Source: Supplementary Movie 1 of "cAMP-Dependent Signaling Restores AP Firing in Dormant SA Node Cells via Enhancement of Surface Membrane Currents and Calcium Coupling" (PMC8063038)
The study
The authors isolate single pacemaker cells from the guinea pig sinoatrial node, including cells that do not fire action potentials at baseline (called dormant), and test what raising cAMP signalling does to their membrane potential and calcium.

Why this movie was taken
It records calcium and voltage together in one initially dormant cell, before, during and after a drug. The caption names cell-permeant CPT-cAMP (300 µM in the methods); the main text cites the video for isoproterenol, so the drug is slightly unsure. Top: Fluo-4 fluorescence (grey, brighter when calcium rises), non-confocal camera, 63x, 100 frames/s, about 36 °C. Bottom: membrane potential (black, mV), whole-cell calcium (green) and summed area of detected local calcium releases (LCR ensemble, red) against time in ms. The movie is in labelled segments (e.g. Baseline, Washout2); axis ranges differ between the first and last frames. No scale bar is visible in those frames.

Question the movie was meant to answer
How do local calcium signals, whole-cell calcium and membrane potential behave, and relate to each other, in each condition?

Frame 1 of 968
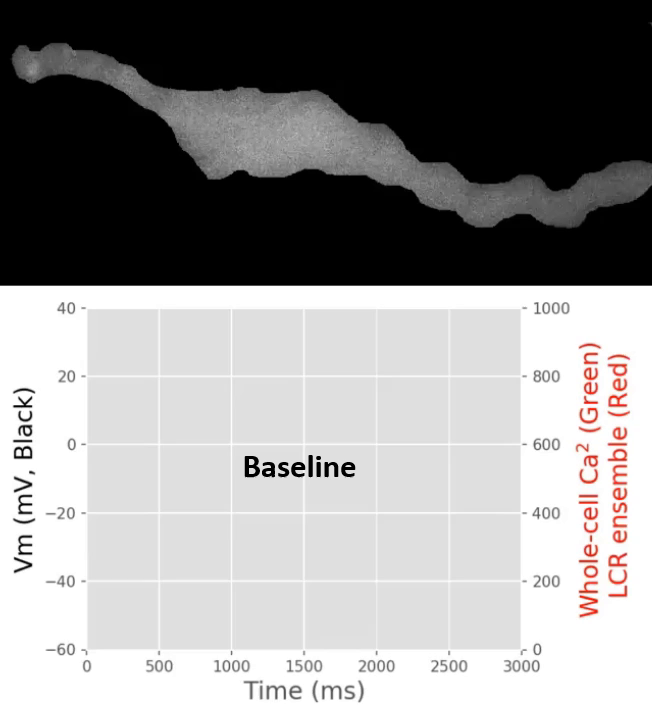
This is a single guinea pig pacemaker cell, long and spindle-shaped, with a broad body tapering into slender processes. In sinoatrial cells generally, two coupled systems drive each beat. Ryanodine receptors on the sarcoplasmic reticulum release local puffs of calcium (LCRs) during diastole, and the sodium-calcium exchanger extrudes that calcium, carrying inward current that, with HCN and L- and T-type calcium currents, depolarizes the membrane. At threshold, L-type channels fire the action potential and trigger calcium release throughout the cell; SERCA then refills the store. cAMP acts on both sides: it opens HCN channels directly and, through PKA, phosphorylates phospholamban and L-type channels, speeding store refilling and calcium entry.

In a dormant cell this loop presumably runs too weakly or too out of step to reach threshold. The experiment asks whether cAMP signalling can strengthen and synchronize LCRs enough to start firing, and whether washout reverses it.

At this baseline instant, the cell's calcium appears quiet: Fluo-4 is dim and diffuse, with no distinct release site or wave. The brighter body probably reflects its thickness under non-confocal imaging, and the small bright spot at one tip is ambiguous. No voltage or calcium trace has been drawn yet, so dormancy here rests on the authors' description.

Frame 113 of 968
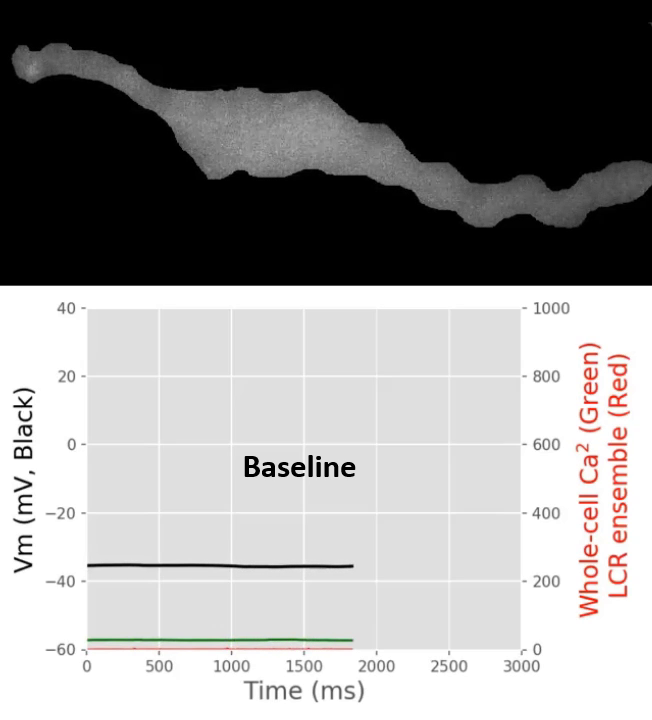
The cell is electrically silent, so its dormancy is now visible directly. Over about 1.8 s, membrane potential holds near -35 mV with no action potential, no diastolic ramp and less than about 1 mV of drift, so inward and outward currents must be almost balanced.

This resting level is depolarized; firing sinoatrial cells generally repolarize to about -60 mV between beats. At -35 mV, HCN channels would be mostly closed, T-type channels largely inactivated and L-type channels probably partly so, leaving little to drive a spontaneous upstroke.

The calcium side is equally quiet. Whole-cell Fluo-4 stays flat, and the LCR ensemble sits at zero apart from barely detectable blips, which could be tiny isolated releases or detection noise. No voltage deflection accompanies them. The store is probably releasing too little calcium for sodium-calcium exchange to move the membrane, although non-confocal imaging could miss weak, spark-like events. The spot at the tip stays constant, which argues against a calcium release.

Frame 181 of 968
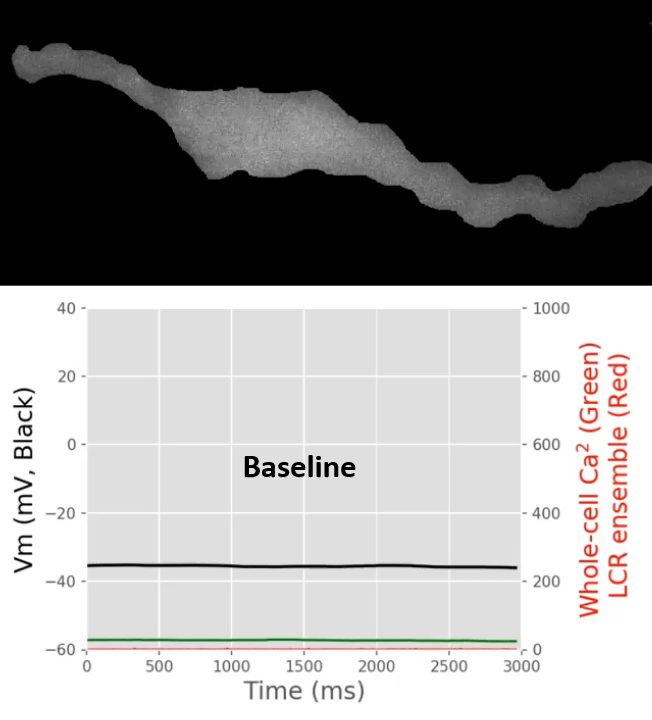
The cell stays dormant for the rest of this roughly 3 s baseline. Its membrane potential holds at about -35.5 to -36 mV, with a shallow wander near 2.1 s that is under 1 mV and has no LCR burst alongside it. The LCR ensemble stays essentially at zero, and no release focus stands out in the body or processes before about 2.4 s. Whole-cell Fluo-4 dips and recovers by about 5% over roughly a second, but voltage does not follow it, so this slow wander, whether calcium or illumination, is not exchanged for membrane current detectably. Several beats would normally fit into this time in a firing guinea pig pacemaker cell, whose average cycle is about 390 ms (PMC5612473), so this is not just a long diastole. Neither the calcium store nor the membrane channels appear to be starting a cycle.

Near 2.4 s the bright spot at the tip fades within about 200 ms and stays dim. The brightness pattern changes at the same moment along both processes and across the body, so a small shift of the cell or its focus explains this better than clearance of local calcium. Voltage shows no mark of it.

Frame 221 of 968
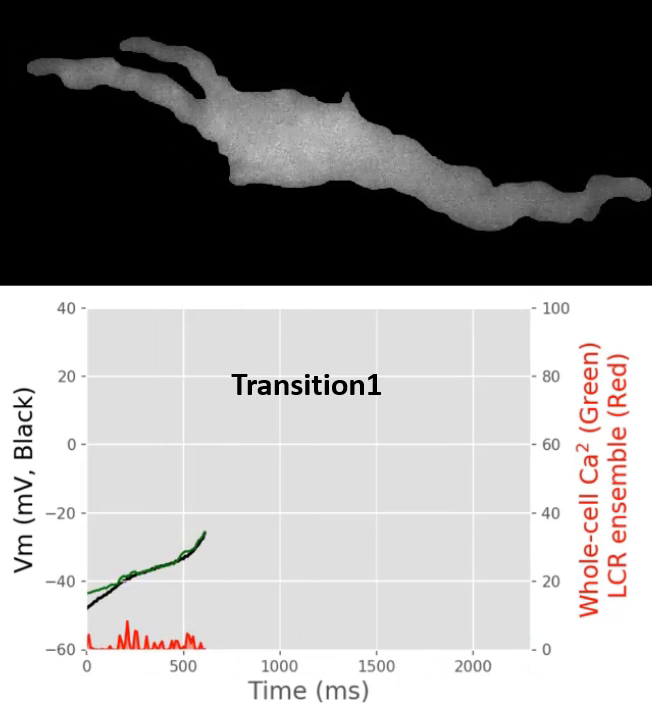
The cell has left its dormant state and is making a diastolic depolarization. This is a new segment, so the onset of the change was not shown. Membrane potential starts near -48 mV, more negative than baseline, perhaps after an earlier oscillation or through added potassium current. That would free some calcium channels from inactivation. It climbs quickly to about -40 mV by 200 ms, slows, then steepens after 500 ms to about -26 mV, with no full upstroke yet.

LCRs flicker throughout, and whole-cell calcium roughly doubles, with Fluo-4 finally brightening across the body. Release starts as small foci near the forked end around 170 to 205 ms. From about 435 to 500 ms a larger one, some 35% above its surroundings, sits on the body's edge on the side of the short branch, just before the slope steepens. That order is consistent with sodium-calcium exchange and L-type current reinforcing each other, but the largest LCR count, near 210 ms, precedes a slower phase, so LCR area alone does not set the slope.

The calcium axis is now tenfold finer, which would reveal smaller LCRs. However, no focus of this strength appeared in the baseline fluorescence, so local release has probably grown.

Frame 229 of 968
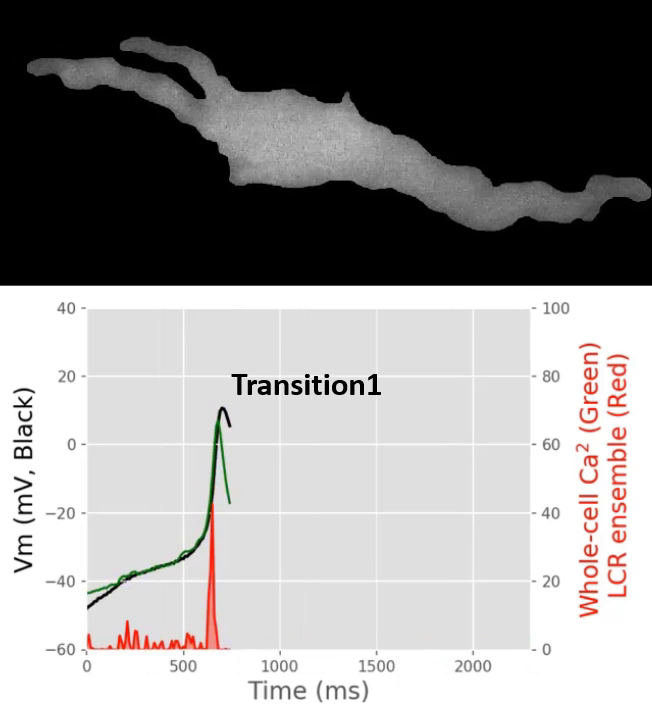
The dormant cell now fires a full action potential, the first seen here. From about -26 mV the membrane rises to roughly +11 mV in about 90 ms, a slow upstroke that fits L-type calcium current better than sodium current. LCRs first surge about fivefold over the earlier largest burst, peaking near 650 ms. Whole-cell calcium then peaks near 680 ms and voltage near 705 ms.

That order fits release and membrane current reinforcing each other, with sodium-calcium exchange helping recruit L-type channels. However, the surge begins when those channels are probably already opening, so some counted LCRs may be triggered releases. Their count then falls to zero, probably because local events merge into the global transient.

Fluo-4 brightens across the body and into its processes, most strongly near the forked end. Calcium then falls by a third while the membrane is still positive, suggesting that release has ended and SERCA is refilling the store, perhaps aided by cAMP/PKA.

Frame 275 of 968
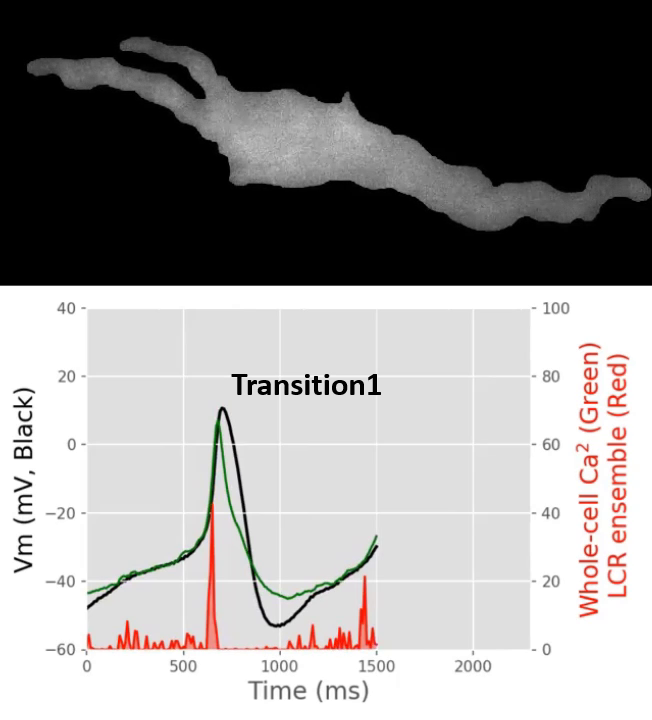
The cell repolarizes and begins a second cycle, so the firing is not a one-off. Voltage falls to about -53 mV by 980 ms, probably through delayed-rectifier potassium current as L-type channels close. Reaching this potential restores channel availability lost at -35 mV, and supports my guess that the segment's -48 mV start followed an earlier beat or oscillation.

Calcium drops quickly, then more slowly, reaching its minimum near 1040 ms. LCRs are almost absent for some 350 ms, and Fluo-4 shows no focus, probably while SERCA refills the store and ryanodine receptors recover. Voltage turns upward before LCRs resume, so potassium-current decay, HCN current or exchanger removal of residual calcium probably starts this depolarization.

LCRs then build to a burst near 1440 ms, over twice the previous early-diastolic peak. The edge of the body that released late in the last diastole lights up again, about 40% above its surroundings, so this release site is recurring. By 1490 ms several patches are active across the body. The climb from -48 to -30 mV takes about 385 ms, versus about 570 ms before, consistent with stronger LCR-exchanger feedback, though membrane currents may also have grown.

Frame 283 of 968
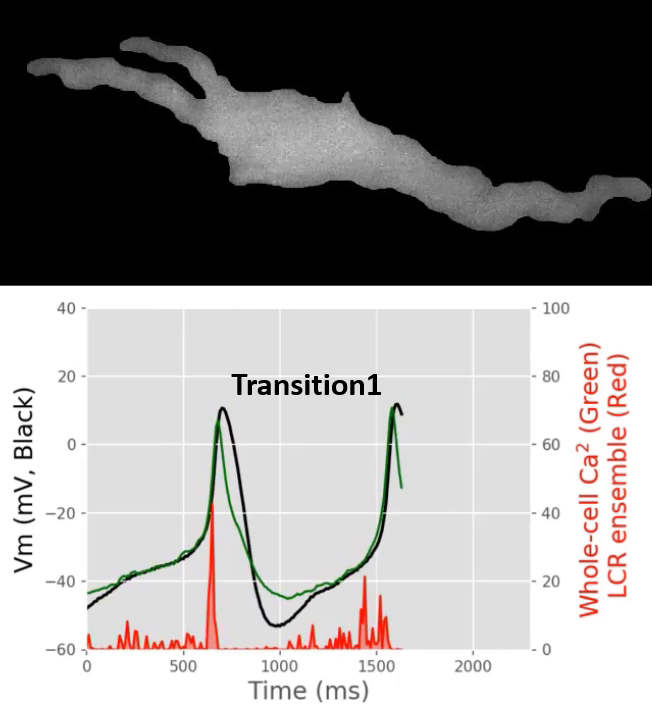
The cell fires a second full action potential about 900 ms after the first, so it is now cycling, though slowly for a guinea pig pacemaker cell. Voltage rises from about -24 to +12 mV in some 75 ms, again a slow, L-type-like upstroke. Whole-cell calcium peaks about 25 ms ahead of voltage, slightly higher than before.

This time LCRs are spread over several bursts, at about 1440, 1520 and 1545 ms, with none near the size of the first beat's surge. Much of that surge was therefore probably triggered release counted as LCRs, and a single huge burst is not needed for firing. The earlier, repeated releases could still sustain exchanger current up to L-type threshold.

Fluo-4 brightens unevenly, strongest in the body near the forked end, suggesting release is not fully synchronous or sites are denser there. It then evens out and dims while voltage is still near +9 mV, so calcium removal already outpaces release and entry.

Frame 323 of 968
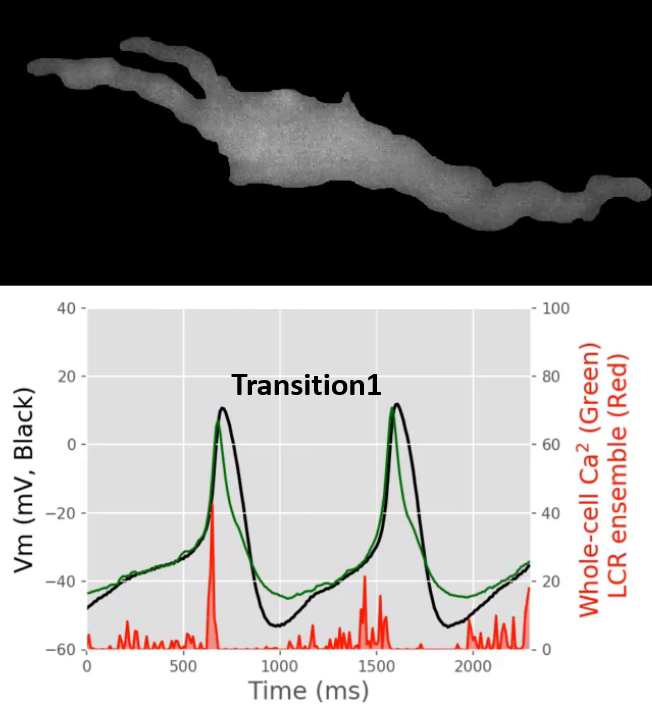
The cell completes a second repolarization and is well into a third diastolic depolarization, so its cycle is repeating with little change in form. Voltage again bottoms near -53 mV, at about 1870 ms, and turns upward while LCRs are almost absent and Fluo-4 shows no focus. This repeats the earlier order, so the turn probably comes from membrane currents or exchanger removal of residual calcium, rather than new release.

LCRs resume clearly near 1980 ms, as whole-cell calcium reaches its minimum, then recur and grow to a burst at about 2290 ms. Fluo-4 brightens in separate patches near the forked end, and the body-edge site fires again, about 40% above its surroundings, so it has now released late in all three diastoles. Ryanodine receptors are probably denser or more excitable there.

The climb from -48 to -36 mV takes about 255 ms, against 300 ms last time and 385 ms in the first. Diastolic depolarization is therefore quickening progressively. Stronger LCR-exchanger current could explain this, as could larger HCN or calcium currents; three cycles cannot separate them. The trace stops before a third upstroke.

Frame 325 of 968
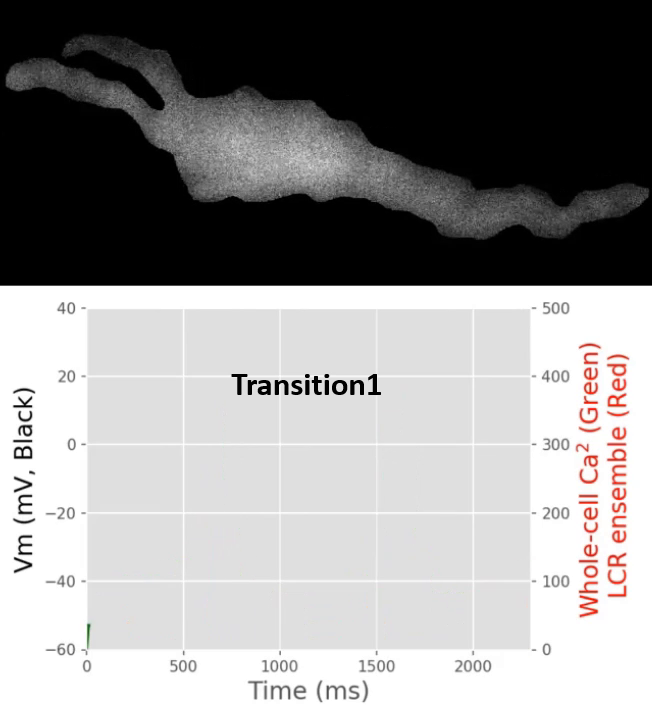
The record cuts to a new segment here, so whether the third depolarization reached threshold is not shown, and the jump from about -36 mV is not a repolarization. Only the first 10 ms or so are drawn. The trace end lies near -53 mV, which, if it is voltage, puts the cell close to the diastolic minimum of its last two beats. That would fit a cell still cycling, rather than one returned to its dormant -35 mV, but one point cannot establish it.

The apparent calcium rise from zero is probably just the start of plotting, because Fluo-4 shows no release wave. Calcium looks diffusely higher in the body than in the processes, which thickness alone could explain. The body outline has changed across the cut, perhaps from cell movement or a new mask, so it is not evidence of contraction. The calcium axis is now five times coarser, so LCRs like the previous ones would look much smaller. The label still reads Transition1, leaving the drug stage uncertain.

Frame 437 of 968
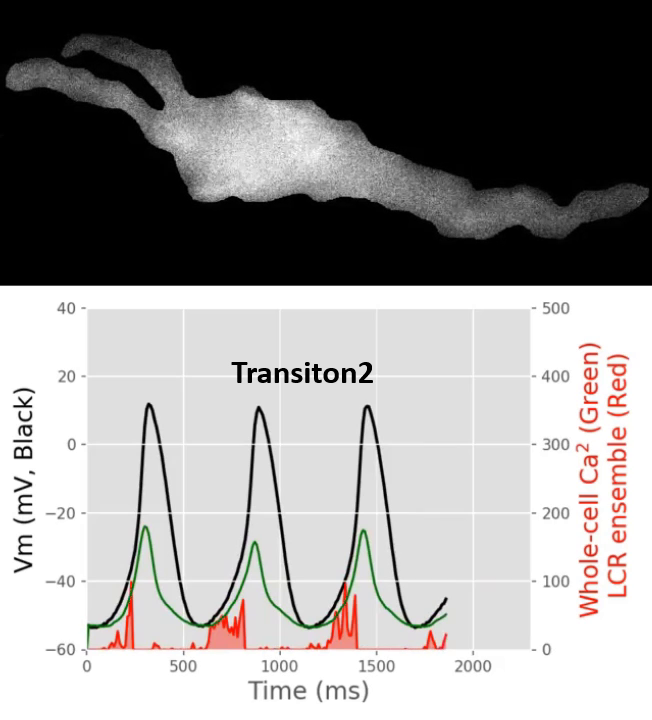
The cell now fires regularly at about 105 beats per minute: voltage peaks fall near 320, 890 and 1450 ms, so the cycle has shortened from about 900 to 565 ms. Diastole accounts for nearly all of this. Peak to minimum still takes about 265 ms, with similar limits (+11 and -54 mV), but minimum to next peak has fallen from about 625 to 295 ms.

Each calcium transient is also larger, with whole-cell calcium peaking near 157 to 181 against 67 to 70 before. The cut may have changed the recording scale, but a better-filled store and more L-type entry would do this.

LCRs now resume within tens of milliseconds of the minimum, recur during the climb and vanish as global calcium rises, 20 ms or so ahead of voltage. In the second diastole, one focus on the body's edge starts only about 40 ms after the minimum, lasts at least 70 ms and spreads, accounting for much of the LCR plateau. Earlier release fits cAMP/PKA-driven SERCA refilling, which would bring exchanger current forward, though stronger HCN or L-type current could contribute. LCRs arrive as a late burst, a plateau or several spikes, yet the intervals differ little, so summed LCR area alone does not set timing. A fourth depolarization is under way, near -45 mV.

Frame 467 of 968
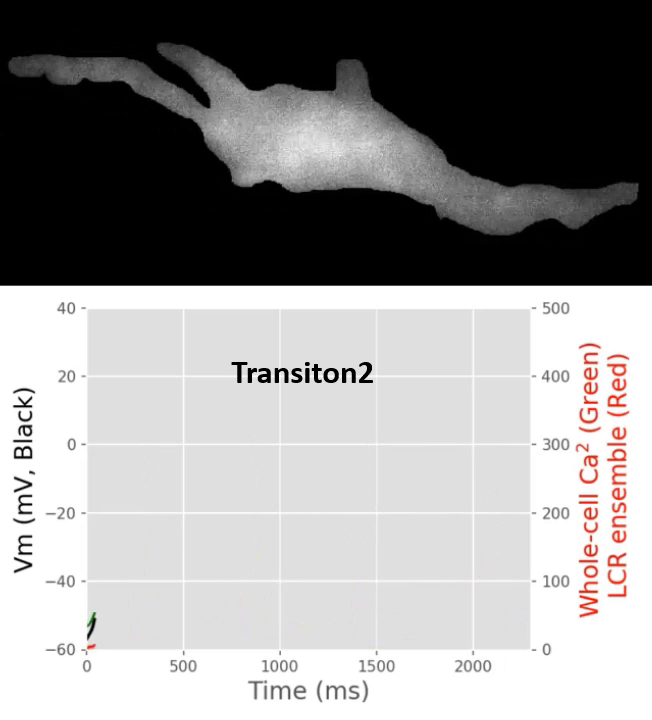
The cell completes a fourth beat on schedule, peaking near +11 mV about 560 ms after the third, so its faster rhythm is holding. LCRs build during diastole, but their largest spike, near 1985 ms, comes when voltage has already reached about 0 mV, so it is probably release triggered by L-type current rather than a pacemaking event. Fluo-4 is already intense in the body at about -34 mV, while the long process brightens later, so calcium rises first in the body.

During late repolarization the body brightens locally toward the long process, then near the forked end as voltage reaches about -53 mV. Thickness cannot explain this change of site, so small releases are likely even though the LCR count is almost zero. This weakens my earlier inference that membrane currents turn the voltage before release resumes; the count may miss early LCRs.

The record then cuts to a new segment, still labelled Transition2. Voltage climbs from about -57 to -51 mV in roughly 40 ms, while calcium rises. If sustained, that slope would fit stronger cAMP-driven exchanger or HCN current.

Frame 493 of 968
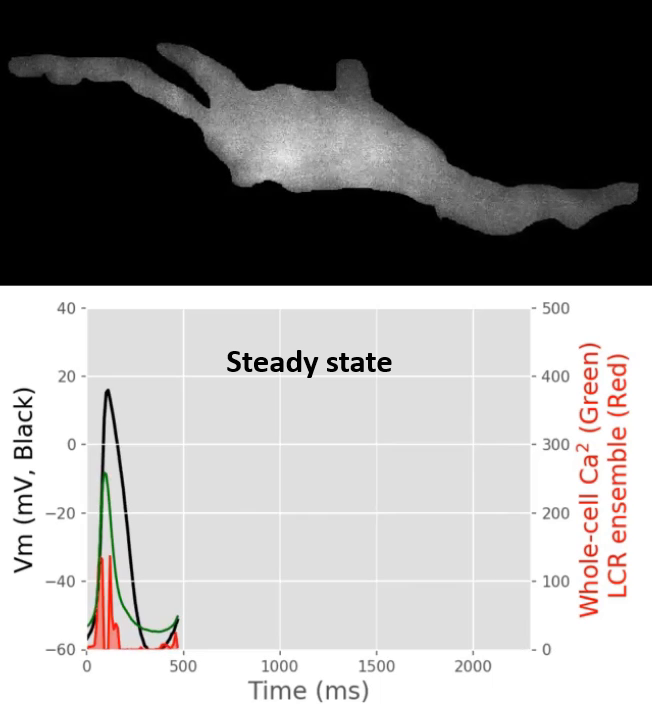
The cell has settled into a stronger, faster rhythm, with firing under drug now labelled steady state. The unbroken trace means this segment began here, so the Transition2 label in my last note was only lagging. The membrane peaks near +16 mV and drops below -60 mV within about 200 ms, off the axis, against a +11 to -54 mV swing before. It then climbs back through -51 mV about 430 ms after its first crossing, implying roughly 140 beats per minute if this beat is typical. PKA probably enlarges L-type and delayed-rectifier currents, while the deeper minimum and cAMP both favour HCN opening.

Calcium peaks higher again, near 255 against about 170, some 15 ms before voltage, and clears quickly. If the scale held across the cut, larger L-type entry from a fuller store would explain it. A discrete release appears in the body toward the long process at about the time voltage returns to the axis, followed by brightening near the forked end as voltage climbs. Because the minimum is hidden, whether release precedes the turn cannot be settled. The second LCR peak, during calcium's decline, may be residual uneven release or detection error.

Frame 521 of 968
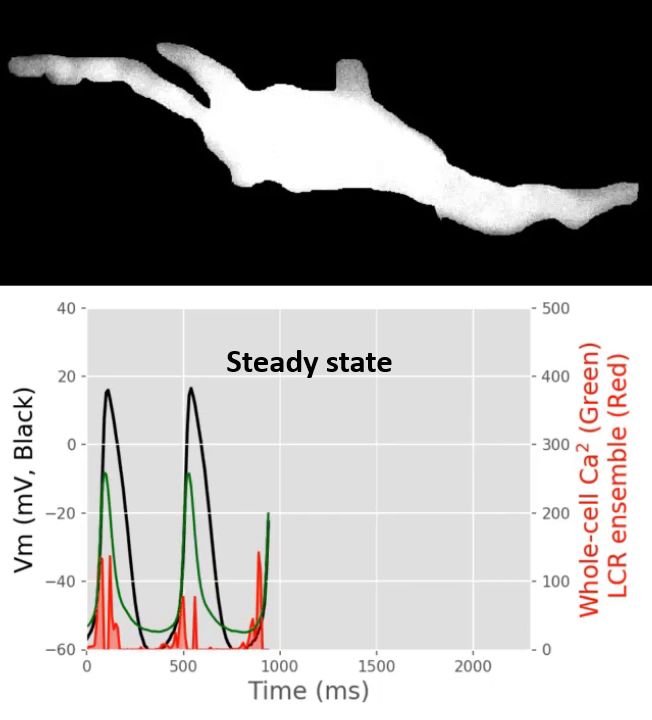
The drug-treated cell is holding its faster rhythm. A second action potential peaks about 430 ms after the first, again near +16 mV, and a third upstroke arrives on schedule, confirming roughly 140 beats per minute. Calcium again leads voltage by about 15 ms and clears to the same diastolic level each cycle, which suggests SERCA and the exchanger are keeping pace with release and entry.

By about 800 ms Fluo-4 is dim and nearly even. LCRs then resume while voltage is still below -60 mV, with local brightening near the forked end and toward the long process, so release begins early enough to feed exchanger current, alongside HCN current. The third prethreshold burst is larger and earlier relative to its upstroke than the second, yet the interval barely changes. Membrane currents probably stabilize timing, and LCR area is an imperfect measure of release.

The post-peak LCR spike recurs at a similar phase, so it is not random error; uneven calcium decay counted as LCRs is plausible.

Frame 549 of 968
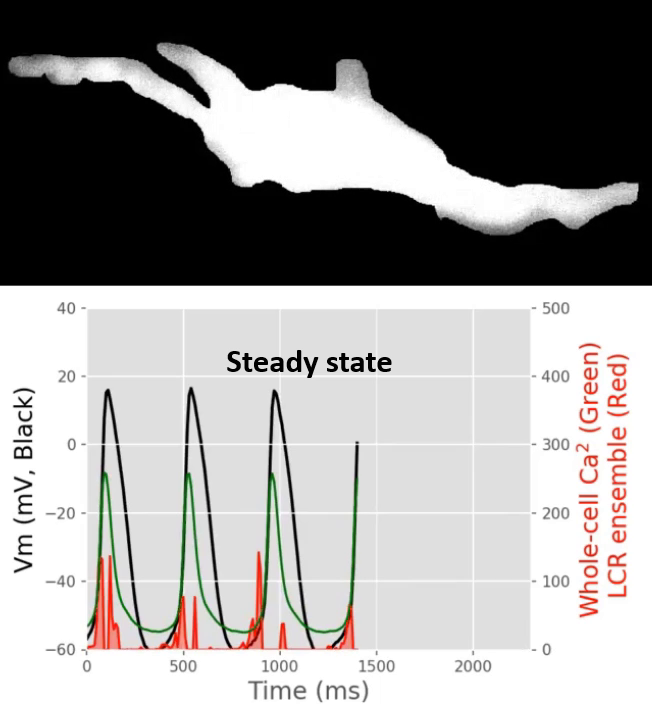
The cell keeps its cAMP-driven rhythm at close to 140 beats per minute. Its third action potential again peaks near +16 mV, about 430 ms after the second. The fourth upstroke has reached 0 mV, about 445 ms after the third did, some 15 ms late. Calcium falls by about 40% while voltage is still near +9 mV, so fast removal, probably mainly SERCA, readies the store early.

During the next diastole the body brightens first toward the long process, near 1265 ms, as voltage re-emerges around -60 mV. About 50 ms later, patches appear near the forked end and along the body's lower edge, and whole-cell calcium starts to climb. This sequential recruitment would feed growing exchanger current alongside HCN current. The same end of the body led in the two previous diastoles, each time about 310 to 320 ms after the preceding upstroke, so this site probably recovers first and keeps a steady period.

The prethreshold LCR burst is less than half the previous one, and the beat comes only slightly late. Weaker exchanger support could cause the delay, while membrane currents limit it. The post-peak LCR spike keeps shrinking while the calcium transient stays constant, so it probably does not pace the cell.

